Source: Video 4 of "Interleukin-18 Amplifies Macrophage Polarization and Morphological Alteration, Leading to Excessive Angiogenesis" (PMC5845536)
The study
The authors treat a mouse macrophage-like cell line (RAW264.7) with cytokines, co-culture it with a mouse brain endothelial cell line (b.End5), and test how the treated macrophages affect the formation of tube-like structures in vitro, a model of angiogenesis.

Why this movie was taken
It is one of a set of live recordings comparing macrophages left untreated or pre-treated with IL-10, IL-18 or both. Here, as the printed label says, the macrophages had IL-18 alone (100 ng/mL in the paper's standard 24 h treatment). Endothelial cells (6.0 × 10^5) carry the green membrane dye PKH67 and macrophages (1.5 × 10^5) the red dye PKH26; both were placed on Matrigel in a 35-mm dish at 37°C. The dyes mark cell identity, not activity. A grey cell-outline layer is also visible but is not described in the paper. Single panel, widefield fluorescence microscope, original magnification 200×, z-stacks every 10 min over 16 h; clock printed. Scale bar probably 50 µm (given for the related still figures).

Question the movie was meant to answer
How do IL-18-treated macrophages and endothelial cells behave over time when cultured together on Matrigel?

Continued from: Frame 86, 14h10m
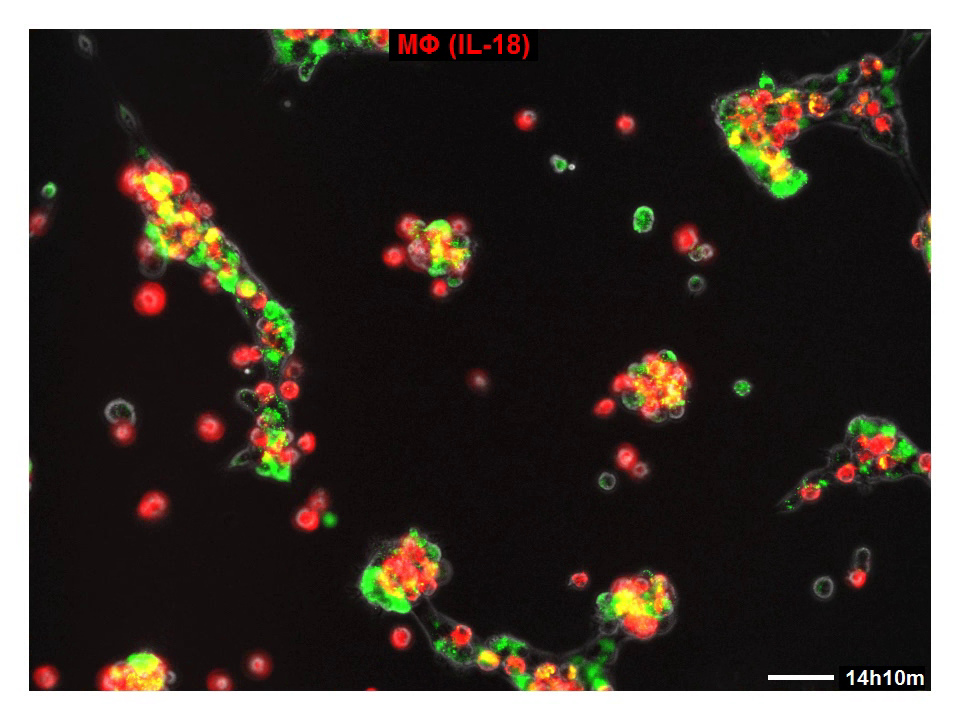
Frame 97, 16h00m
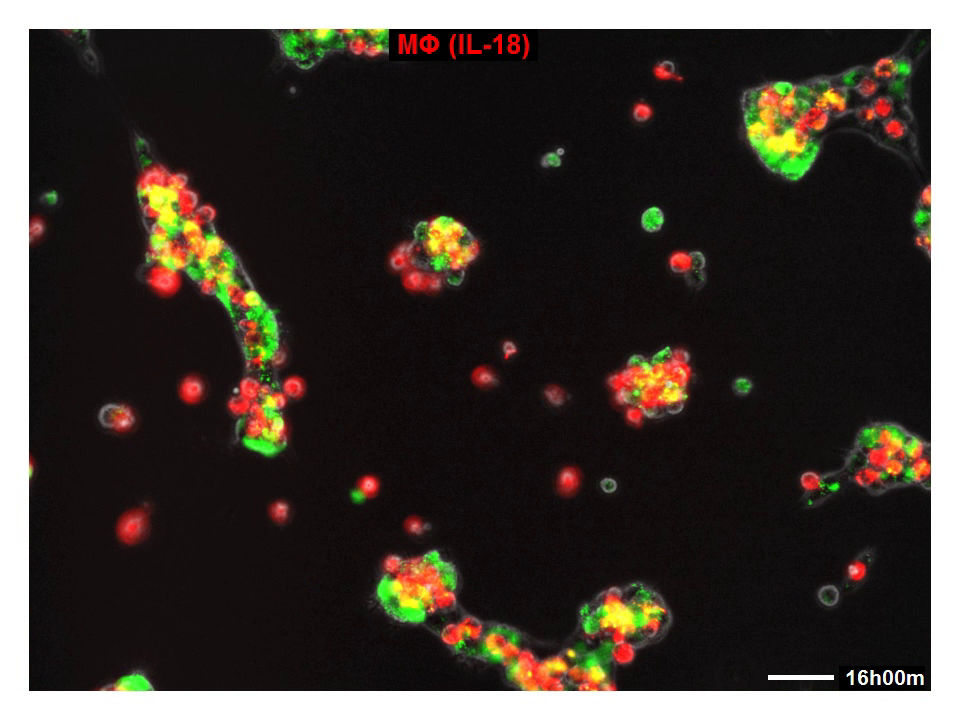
By the end, the endothelial cells are pulling their surviving links into short, thick cords rather than opening new branches. The left-hand chain has held its link, and the pale stretch that once separated its two parts fills with PKH67-spotted cells and macrophages until almost no unlabelled gap is left; its lower end draws upward and a weakly stained side process retracts. The process tying the former column to the bottom cord, narrow at 14h10, shortens and broadens as macrophages and PKH67-labelled cells occupy it. Sustained tension and cell flow probably drive both changes. The upper-right arc's lower arm folds into a smooth clump. The right-hand cord's lower arm also draws back, its tip by roughly 25 µm, although macrophages are still attached along it, so their presence does not prevent retraction.

The macrophage trio nears the left-hand cord's tip by 15h00 but separates; one macrophage carries the PKH67 body away, overlapping it around 15h30 before it shows again as a separate body, so carriage need not deliver cells to cords.

No closed mesh formed in this field over 16 h. In the companion fields, untreated macrophages also gave thick cords and clumps without a clear closed mesh, whereas the IL-10 field held closed meshes. IL-18-treated macrophages therefore look closer to untreated ones here, but one field each cannot establish it.

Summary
Endothelial cells built short cords by reaching, joining and contracting, while macrophages repeatedly moved among them. At 0h00 both cell types were round and scattered. By 2h00 macrophages were crawling onto endothelial cells and one another, shifting a median of about 3.5 µm per 10 min against under 1 µm for b.End5, and a minority of b.End5 had begun to spread. Between 3h20 and 5h30 endothelial processes bridged neighbouring clumps, giving short, branched cords. These thickened by 6h40, and an open-sided arc formed by 7h40. Integrin grip on the gel, cadherin adhesion and actomyosin tension probably drove this, although none was measured.

From about 7h40 tightening outweighed new reach. Unattached clumps rounded up, whereas cells held between two partners stayed elongated. One gap of about 50 µm, spanned by a faint process at 9h00, narrowed to about 20 µm by 10h00 as an endothelial tip advanced along it, stayed linked by a pale strand and was filled by labelled cells at 16h00. By the end there were a few thick cords and compact mixed clumps, with no closed mesh in this field. Macrophages were embedded in most of them, while others still wandered through open gel.

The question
This movie answers the descriptive question clearly for this field. IL-18-treated macrophages stayed mobile, bound endothelial cells reversibly and became incorporated into mixed clumps and cords (4h30, 7h40, 16h00). Endothelial cells formed links by 4h30, then mainly contracted; the network coarsened without closing a mesh (10h40, 16h00). Macrophages sat at junctions and near the repaired gap, yet endothelial processes came first at that gap (9h00–10h00) and one extended without obvious macrophage contact by 4h30, so guidance or support is only partly supported. The effect of IL-18 itself is not settled. In the companion fields, cell-covered area fell by about a third over 16 h with untreated macrophages, as here, and I saw no clear closed mesh; with IL-10 it hardly fell, and closed meshes were present from about 9h. IL-10 plus IL-18 gave longer connected cords but a similar fall in area. This suggests that IL-18 alone changed little, but each condition is one field, so replicate fields and an endothelial-only control are needed.

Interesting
1. Attachment at both ends may decide whether endothelial groups stay cords. The free central cord went from about three times longer than wide (6h40) to nearly round (16h00), while the bottom cord and left chain stayed elongated. One tie was not enough: the former tall column rounded although it kept its process to the bottom cord, and the right-hand arm held at one end drew back. Anchored tension could resist cohesion; moderately confident. Myosin II inhibition slows Matrigel patterning in carcinoma cells (PMC6834294), so inhibiting it here, laser-cutting one link and tracking beads in the gel would test this.

2. Macrophages can move endothelial material without evident digestion. One PKH67 body left a clump beside a macrophage at about 13h00–13h30 and was still separate at 16h00, and a small macrophage with PKH67 spots crossed between two structures at 7h10–7h50. Transport is fairly certain; whether the body was viable, and whether the spots were nibbled membrane, is not. RAW264.7 cells do take membrane dye from B cells, but in that work transfer required antibody coating (PMC3022012). Confocal imaging with viability and lysosomal dyes, plus integrin blockade, would help.

3. PKH67-bright cells appear to cap several clumps and cord ends at 16h00, with macrophages often further inside, although macrophages are outermost on the central clumps. This could reflect adhesion-based sorting or simply bright cells overlapping in projection; similar caps in the untreated field argue against an IL-18 effect, and confidence is low. Optical sectioning with genetic labels, and altered cadherin levels, would distinguish these.

